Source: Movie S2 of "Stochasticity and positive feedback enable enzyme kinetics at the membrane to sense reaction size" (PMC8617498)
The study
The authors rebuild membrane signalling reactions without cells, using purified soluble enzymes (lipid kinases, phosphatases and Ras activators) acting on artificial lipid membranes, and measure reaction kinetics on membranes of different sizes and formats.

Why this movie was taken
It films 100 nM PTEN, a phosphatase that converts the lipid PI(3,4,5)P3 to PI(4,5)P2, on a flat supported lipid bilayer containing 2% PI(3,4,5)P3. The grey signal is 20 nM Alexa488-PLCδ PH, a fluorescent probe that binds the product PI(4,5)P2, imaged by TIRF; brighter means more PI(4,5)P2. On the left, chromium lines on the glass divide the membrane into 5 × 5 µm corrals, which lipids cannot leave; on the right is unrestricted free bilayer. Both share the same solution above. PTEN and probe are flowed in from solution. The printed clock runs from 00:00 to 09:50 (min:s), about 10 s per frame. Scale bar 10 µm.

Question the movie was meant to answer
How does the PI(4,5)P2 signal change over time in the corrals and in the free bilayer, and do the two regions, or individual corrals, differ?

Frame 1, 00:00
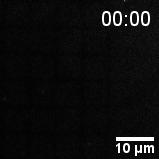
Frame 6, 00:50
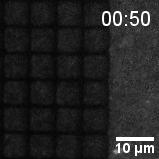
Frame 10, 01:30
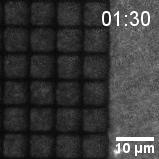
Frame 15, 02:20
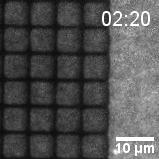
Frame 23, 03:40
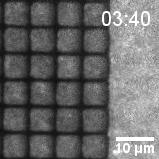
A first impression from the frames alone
The corral rate deficit is present from the first measurable product and does not grow during the early rise. Seen (notes' measurements): from 00:50 to 02:20 the free-to-corral ratio stays near 2.0, so both rise in proportion, and it narrows only as the free bilayer slows. Inference: if the final ratio of about 1.34 is the optical or accessible-lipid offset, corrals run at about two-thirds of the free rate from the start. Feedback building gradually from zero product should make the ratio diverge first. The steady ratio suggests that the feedback sets in or saturates at very low product, within the first tens of seconds, or that something other than accumulated product limits corrals, such as initial PTEN capture or retention on PI(3,4,5)P3.

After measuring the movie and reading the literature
Walled-in membranes run slower from the start
In one movie, all 20 measured walled-off membrane patches turned over lipid more slowly than the open membrane beside them, on average at about two-thirds of its speed, and that proportion stayed constant from about 50 seconds until the open membrane began to level off.

PTEN turns PI(3,4,5)P3 into PI(4,5)P2 and is helped by its own product, which holds it on the membrane. The first reader noticed that corrals lag the open bilayer by the same proportion throughout the early rise.

What cannot be tested comes first. There is one movie of this reaction, no recording faster than 10 s, no preloaded-product condition and no view of PTEN itself. The mechanism is therefore inference.

The observation holds. All 20 of 20 measured corrals are slower than the free bilayer. Between 00:50 and 02:20 the raw ratio is about 2.0; scaled to plateau it is 1.56 (1.53-1.59) without trend, so corrals run at about 64%. Earlier, at 00:20-00:40, the scaled ratio is 1.31-1.51. Slopes, which ignore constant background, suggest the full deficit is already there, but a brief growth is not excluded. In no-feedback S5 the same scaled ratio starts falsely high at 1.60, which shows how fragile the first frames are.

The interpretation cannot be decided. A growing gap is detectable with this measurement: PIP5K climbs from 1.35 to 3.5 and PTEN-DrrA slightly, to 1.18. PTEN lacks such growth after about 00:50, which fits feedback engaged very early. But a flat ratio also came from models without early saturation, and most models in the right range, 31 of 42, were not flat. A Hill curve still fits the whole trace better than a delayed exponential.

Corrals are also strikingly alike: progress varies by 5-6%. In a simplified 453-run scan, every stochastic model with a ratio of 1.3-1.8 varied by at least 19%, including the flat ones. Noise alone, as I modelled it, struggles; so does my preferred explanation unless something lowers all corrals evenly. A uniform difference in PTEN retention would, but the source's controls lose the effect without the product-binding domain, albeit at far higher enzyme concentrations.

An optical rival remains: if the free plateau were compressed, the deficit could vanish. Clipping is negligible, but no calibration exists.

The source already plots these curves. Fig. 2C and Fig. S2A show nearly straight traces parting within 20-30 s and tightly grouped corrals. It does not state the fixed proportion, and its simulated curves part later. Fig. S12 was not viewed. PMC5813967, the nearest other paper opened, reports a seconds-long product-dependent PTEN lag without corrals.

Verdict: real, already plotted, with an unproven implication.

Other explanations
1. Gradual product feedback weakened by copy-number noise, as in the paper's minimal model: about 20%. For: genetic and substrate controls; residual sigmoidality; lower ratio in frames 3-5. Against: flat ratio from 00:50, and uniform corrals (in the scan every model with a ratio of 1.3-1.8 had progress CV of at least 0.19). The scan is simplified, has 453 runs and is not the paper's Gillespie code. The paper's simulated curves start together and part later (Fig. 5C).

2. A deterministic difference in PTEN capture or retention on corralled membrane, independent of product: about 25%. For: steady ratio, low variation. Against: no deficit with PTEN lacking the PIP2-binding domain or on PI(3,4)P2, though those used 23 and 3 uM enzyme, so they are not exact tests.

3. Readout effect: about 10%. A constant scale factor divides out. A compressed free-bilayer plateau would not: if the true plateau ratio were about 2.1, the scaled curves would coincide until the free signal bends, which matches the flat part. Against: little clipping, ratios of about 1.2-1.5 in S4, S5 and S6, under 0.1% of PIP2 bound by probe according to the paper. The free plateau has no independent calibration and the photon-noise test was not run.

4. Probe or enzyme arrival: about 5%. Extrapolated onsets agree (free 9.8-11.9 s, corral 8.6-11.3 s).

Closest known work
Nearest: PMC8617498 (source, opened): same experiment, same curves, same size effect. Left as new: only the statement that the proportion is steady from about 00:50, its contrast with PIP5K, and the mismatch between corral uniformity and noise models; all are re-readings of its data.

PMC5813967 (opened, passages by keyword): PTEN on supported bilayers; sigmoid with a lag of about 6 s at 0.2% initial PI(4,5)P2 and a modelled lag that shortens with more product. Same: early product-dependent onset. Differs: no corrals or size comparison.

PMC7048775 (opened, passages by keyword): single-molecule PTEN; dissociation 27.6 per s at 1 mol% and 15.9 per s at 10 mol% PI(4,5)P2. Same: product retains PTEN. Differs: no size comparison in the passages read.

Not opened, search listing only: PMC9470164, PMC11405805 (PIP5K feedback), PMC4687633 (size sensing by clustering).

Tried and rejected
Rejected: display clipping (0.07% of pixels); delayed corral start (onsets agree); a growing depletion zone beside the barrier (strip stays near 0.9 of the interior); brightness explaining rate (r = 0.33 over 20 corrals).

Results against my reading: scaled ratio lower in frames 3-5; one of five backgrounds gives a falling ratio; Hill fits better than exponential; scaled ratios are fragile near baseline, as no-feedback S5 starts at 1.60 and S4 at 0.36, and S6 drifts to 0.87-0.89 late because its free plateau is still rising; 31 of 42 models in the right range were not flat, and the flat ones printed vary far too much between corrals; five hand-set models gave a ratio near 1 in three cases.

Positive controls: the ratio measurement finds growth in S8; the variation measurement finds rate CV 0.36 in S8 against 0.05 in S2. But S2 variation is similar to S6 (0.07), a feedback enzyme with a small deficit, so low variation is not unique to PTEN.

Not done: photon-noise test of the free plateau; Fig. S12 not viewed; S1, S3, S7, S9, S11 not opened.

